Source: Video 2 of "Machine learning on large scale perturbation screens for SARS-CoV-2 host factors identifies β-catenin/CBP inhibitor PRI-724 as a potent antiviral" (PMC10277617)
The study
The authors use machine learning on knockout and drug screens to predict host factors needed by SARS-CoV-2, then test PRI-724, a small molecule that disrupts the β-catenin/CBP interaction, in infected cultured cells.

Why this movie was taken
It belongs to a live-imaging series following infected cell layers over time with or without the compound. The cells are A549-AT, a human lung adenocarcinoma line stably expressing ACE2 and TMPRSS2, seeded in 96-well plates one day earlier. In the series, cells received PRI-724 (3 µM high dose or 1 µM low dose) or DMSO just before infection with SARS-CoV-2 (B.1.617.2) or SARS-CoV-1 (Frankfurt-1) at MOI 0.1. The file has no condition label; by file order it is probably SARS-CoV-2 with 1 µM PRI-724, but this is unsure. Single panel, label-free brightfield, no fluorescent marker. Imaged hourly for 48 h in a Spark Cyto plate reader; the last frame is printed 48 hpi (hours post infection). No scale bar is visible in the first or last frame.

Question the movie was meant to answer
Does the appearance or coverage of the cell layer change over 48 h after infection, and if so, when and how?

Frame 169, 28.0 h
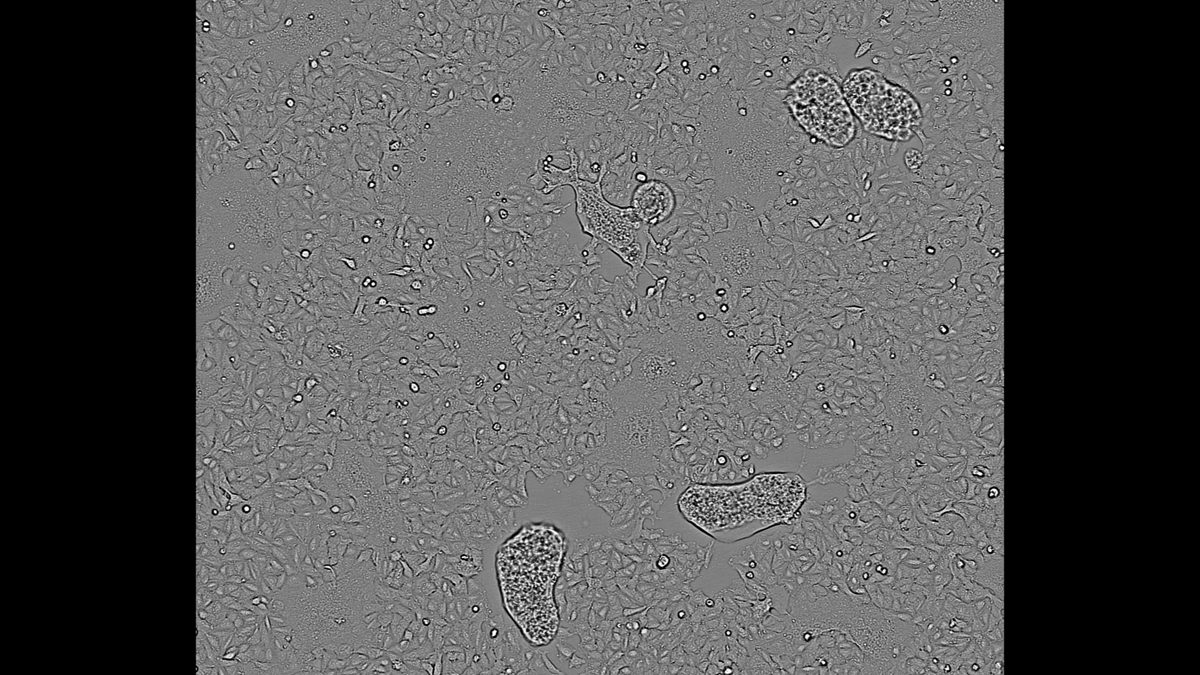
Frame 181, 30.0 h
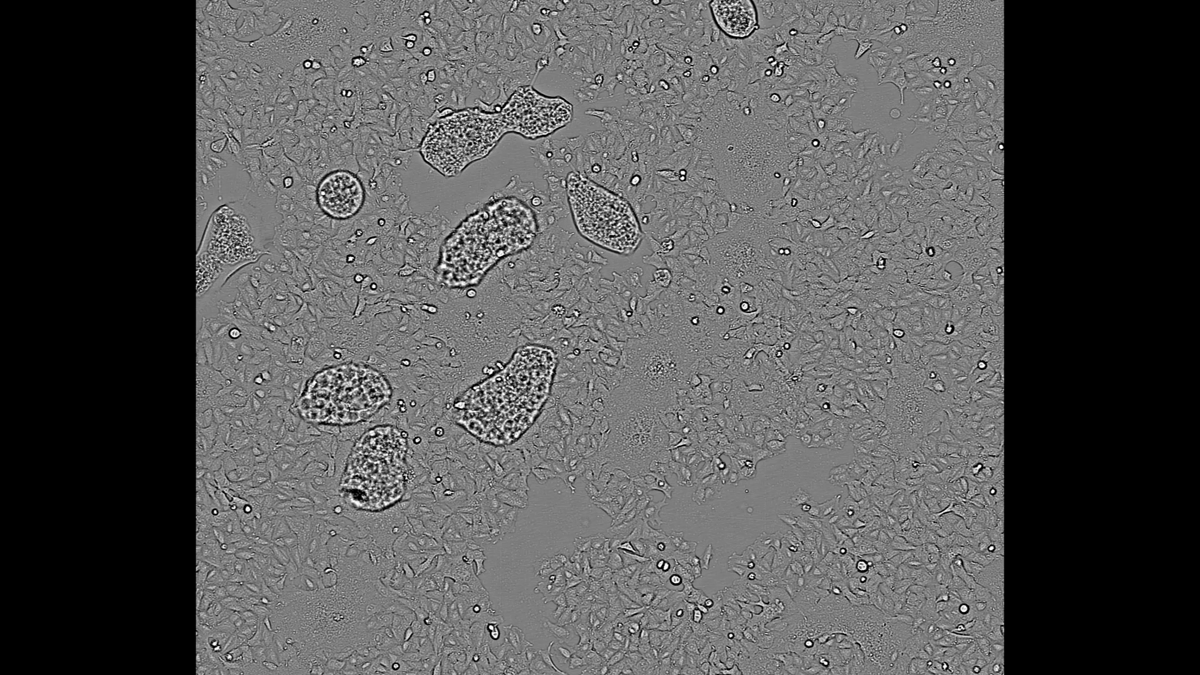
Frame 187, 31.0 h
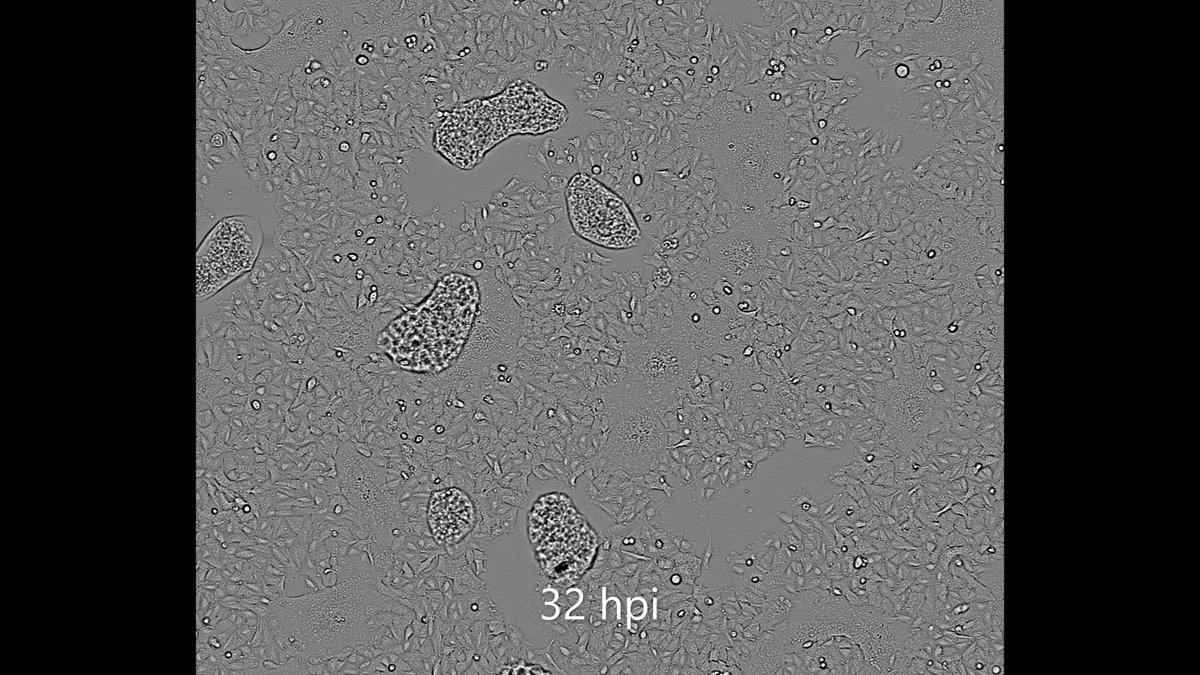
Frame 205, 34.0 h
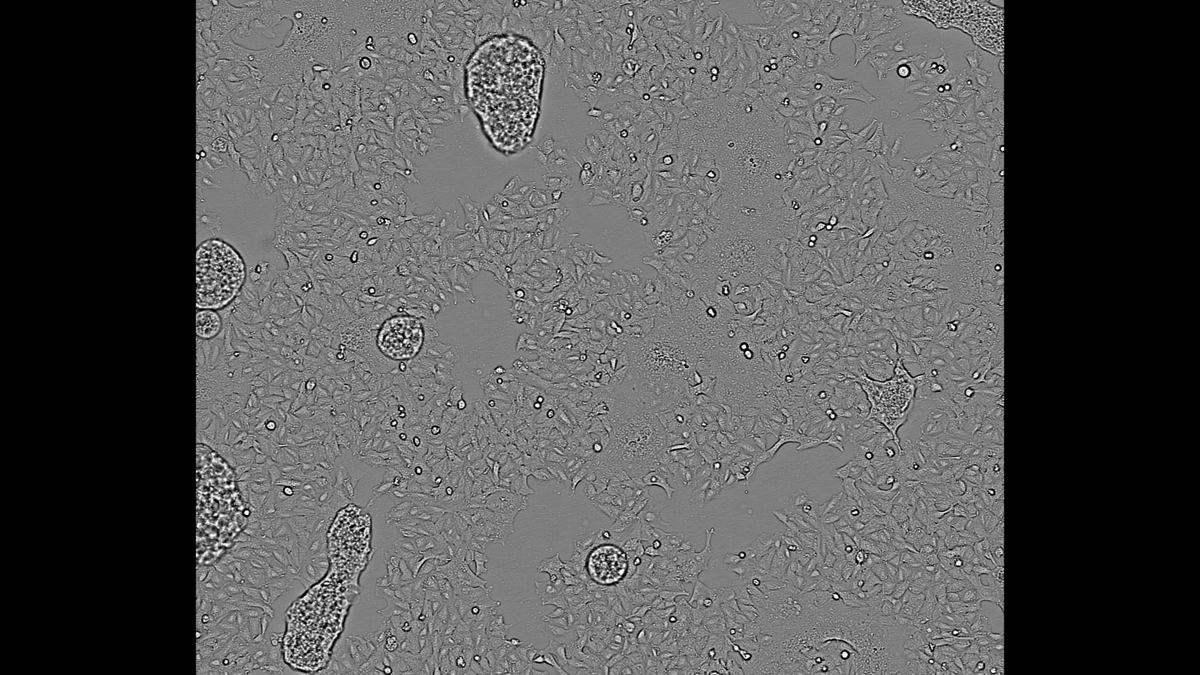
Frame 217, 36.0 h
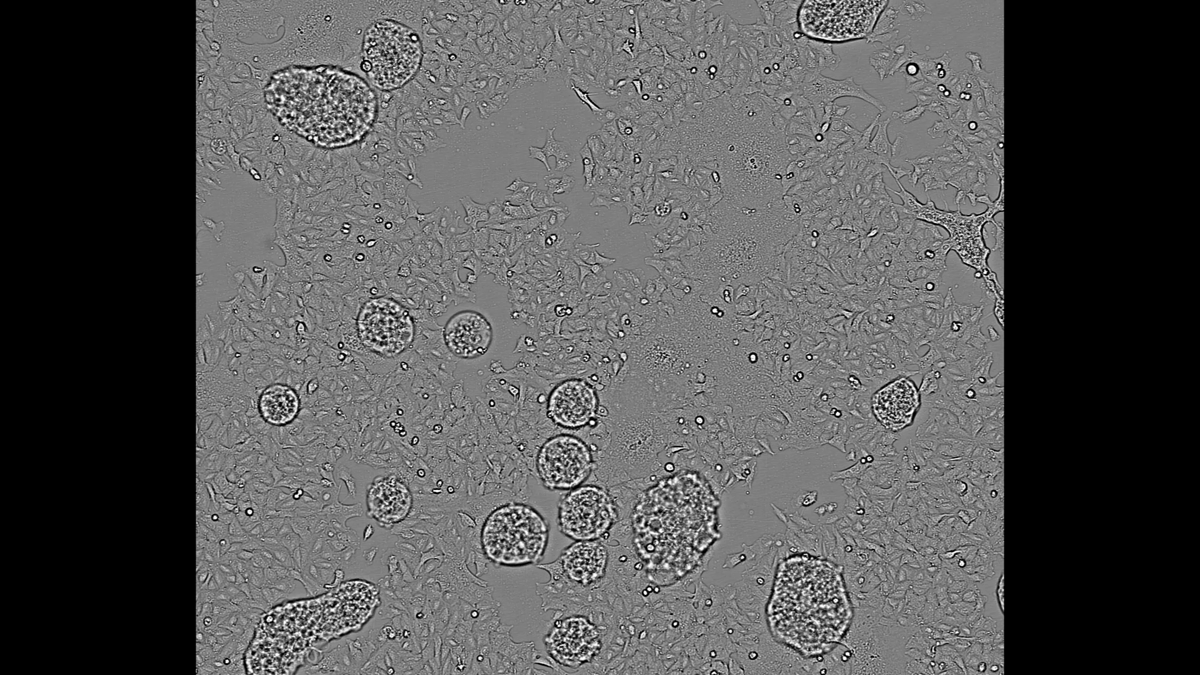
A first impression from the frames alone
Contact with a drifting syncytium may peel up, or fuse with, an attached one. Three collapses coincide with an overlying body. At 28 h a round mass abuts a retracting syncytium with branched attachments. At 31 h a drifter rests on a flat syncytium left of centre; by 32-33 h the flat field beside it is bare, and by 34 h the body has gone and the whole site is open. At 42 h a dense mass with a stretched foot sits on the flat lower-centre syncytium; by 43 h that field is bare and a larger oval body lies there. Both partners should carry spike and perhaps residual ACE2/TMPRSS2, so a drifter could fuse with an attached syncytium and pull it off. Detachment would then promote more detachment, which the notes do not propose. The order could also be reversed: a rising, contracting syncytium may snag drifters. The large mass over the lower-right field at 36 h moved off by 37 h without immediate collapse.

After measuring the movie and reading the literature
Drifting fused cells do not clearly peel others
In this infected cell layer, 12 of 15 flat patches of fused cells shrank or lifted with no floating clump measured on them in the hourly picture before, so the few collapses under a clump are no more than chance would give, although a modest effect cannot be ruled out.

The decisive tests, minute-scale order and mixing of labelled contents, cannot be made: the movie is 49 hourly label-free pictures, each repeated six times. What follows is a count of coincidence, in one well.

Flat syncytia in this A549-AT layer shrink, round up and leave bare holes from about 23 h, and bodies drift over the rest. Two of the reader's three cases are as described. At 31 h a large out-of-focus body lies over a flat syncytium, an hour later bare substrate shows, and by 34 h the site is empty. At 42 h a body with a stretched foot lies on the lower-centre field, which is bare at 43 h. The 28 h case is weaker: the syncytium is flat and uncovered at 27 h and already far retracted when the round body is first seen.

I placed 15 collapses. In 12 no body covered more than 15% of the site in the preceding picture; in 3 one did, against 2.3 expected from randomly shifted bodies (P=0.43; other masks 0.34-0.44). Collapse followed 3 of 19 covered and 11 of 123 uncovered site-hours (P=0.40). The two largest new holes had no body over them for three hours before. The lower-centre field had been covered at 39 h without collapsing.

Some results lean the other way. The odds ratio is 1.9, or 2.8 with a loose mask (P=0.11). A site covered at 36 h stayed flat at 37 h but had collapsed by 38 h. The bodies at 31-33 h and 42-43 h grew about 15%, though an uncontacted syncytium varied as much. A modest effect could be missed.

In other wells, by eye, both inspected syncytia in Video 1 and two in Video 5 contract without a visitor. In Video 3 one does, while the other has a small object on it an hour earlier. Video 6 has isolated masses in view before its sheet peels, so it does not help.

Seen, then: contact is not needed for collapse, and its coincidence is at chance. Untested: what drives retraction. Self-driven shrinkage and adhesion loss, with drifters present by chance or snagged, is my inference. Figure 2 and the passages read report syncytia, lysis and confluence, not contact. The nearest opened paper films syncytia rupturing on their own. Nothing new is established here.

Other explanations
1. Contact or fusion with a drifter triggers or hastens peeling. For: H, N and O collapse within an hour of cover; OR above 1; L collapses within two hours. Against: counts at chance, 16 of 19 covered hours without collapse, growth within scatter. A touching pair at top right at 28 h (about 9,500 px) leaves one body of about 5,300 px at 29 h, close to 4,850 px at 27 h, so it probably did not merge. About 7% as an established-size causal effect; not tested by fusion markers.
2. A retracting syncytium snags drifters (reverse order). For: at 28 h retraction is already advanced; at 42 h the foot looks tethered. Against: the round body at 28 h is gone an hour later. About 20% at single sites; untestable at hourly sampling; compatible with the best explanation.
3. At H or N the body is the local syncytium partly lifted. For: the 32 h body has a finer-textured right edge like an attached sheet; the 42 h body has attached feet. Against: at 31 h the H body is thick, out of focus and distinct from the flat field. About 20% for N, 10% for H.
4. Collapse spreads to attached neighbours (C then D, K then M). Permutation test: 1 pair against 0.6 within 150 px (P=0.48), 2 against 1.5 within 200 px (0.47), 4 against 2.3 within 250 px (0.16), 6 against 3.6 within 300 px (0.09). Not established.
5. Image artefact: repeated frames, but no drift or splice that would create the events.

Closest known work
PMC8384103 (opened), nearest: spike/ACE2 HeLa syncytia filmed forming, growing and rupturing by caspase-9/GSDME pyroptosis. Same: syncytia end on their own after growth. Differs: transfected cocultures, rupture, no drifting bodies or contact test.
PMC11998495 (opened at passages): measles-infected airway epithelium sheds multinucleate clusters through S1P signalling. Same: multinucleate clusters leave a layer. Differs: virus, tissue; the passages read do not describe shed clusters pulling off others.
PMC10507024 and PMC8104966 (search openings only): synapse-like contacts precede spike-driven fusion; makes fusion on contact plausible.
PMC8074759 (opening only): floating A549 cells join by protrusions.
PMC7646020 tried, not in the open collection.
Left as new: nothing established; the contact-peeling idea was not found in this limited search but is not supported here.

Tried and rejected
Automatic overlap from newly bare pixels was not used for causal counts, because a collapsed syncytium covers its own hole and counts as a body; hand-placed footprints and the last hour before collapse replaced it. Second area method included background and was discarded. Neighbour spread P=0.09-0.48. Not done: blind scoring, repeat scoring, the same covered/uncovered count in other wells, syncytia that never collapsed. Footprints are circles placed by eye after seeing the collapses, and crowded late events (36-47 h) may be missed. Not possible: minute-scale order, labelled content mixing.

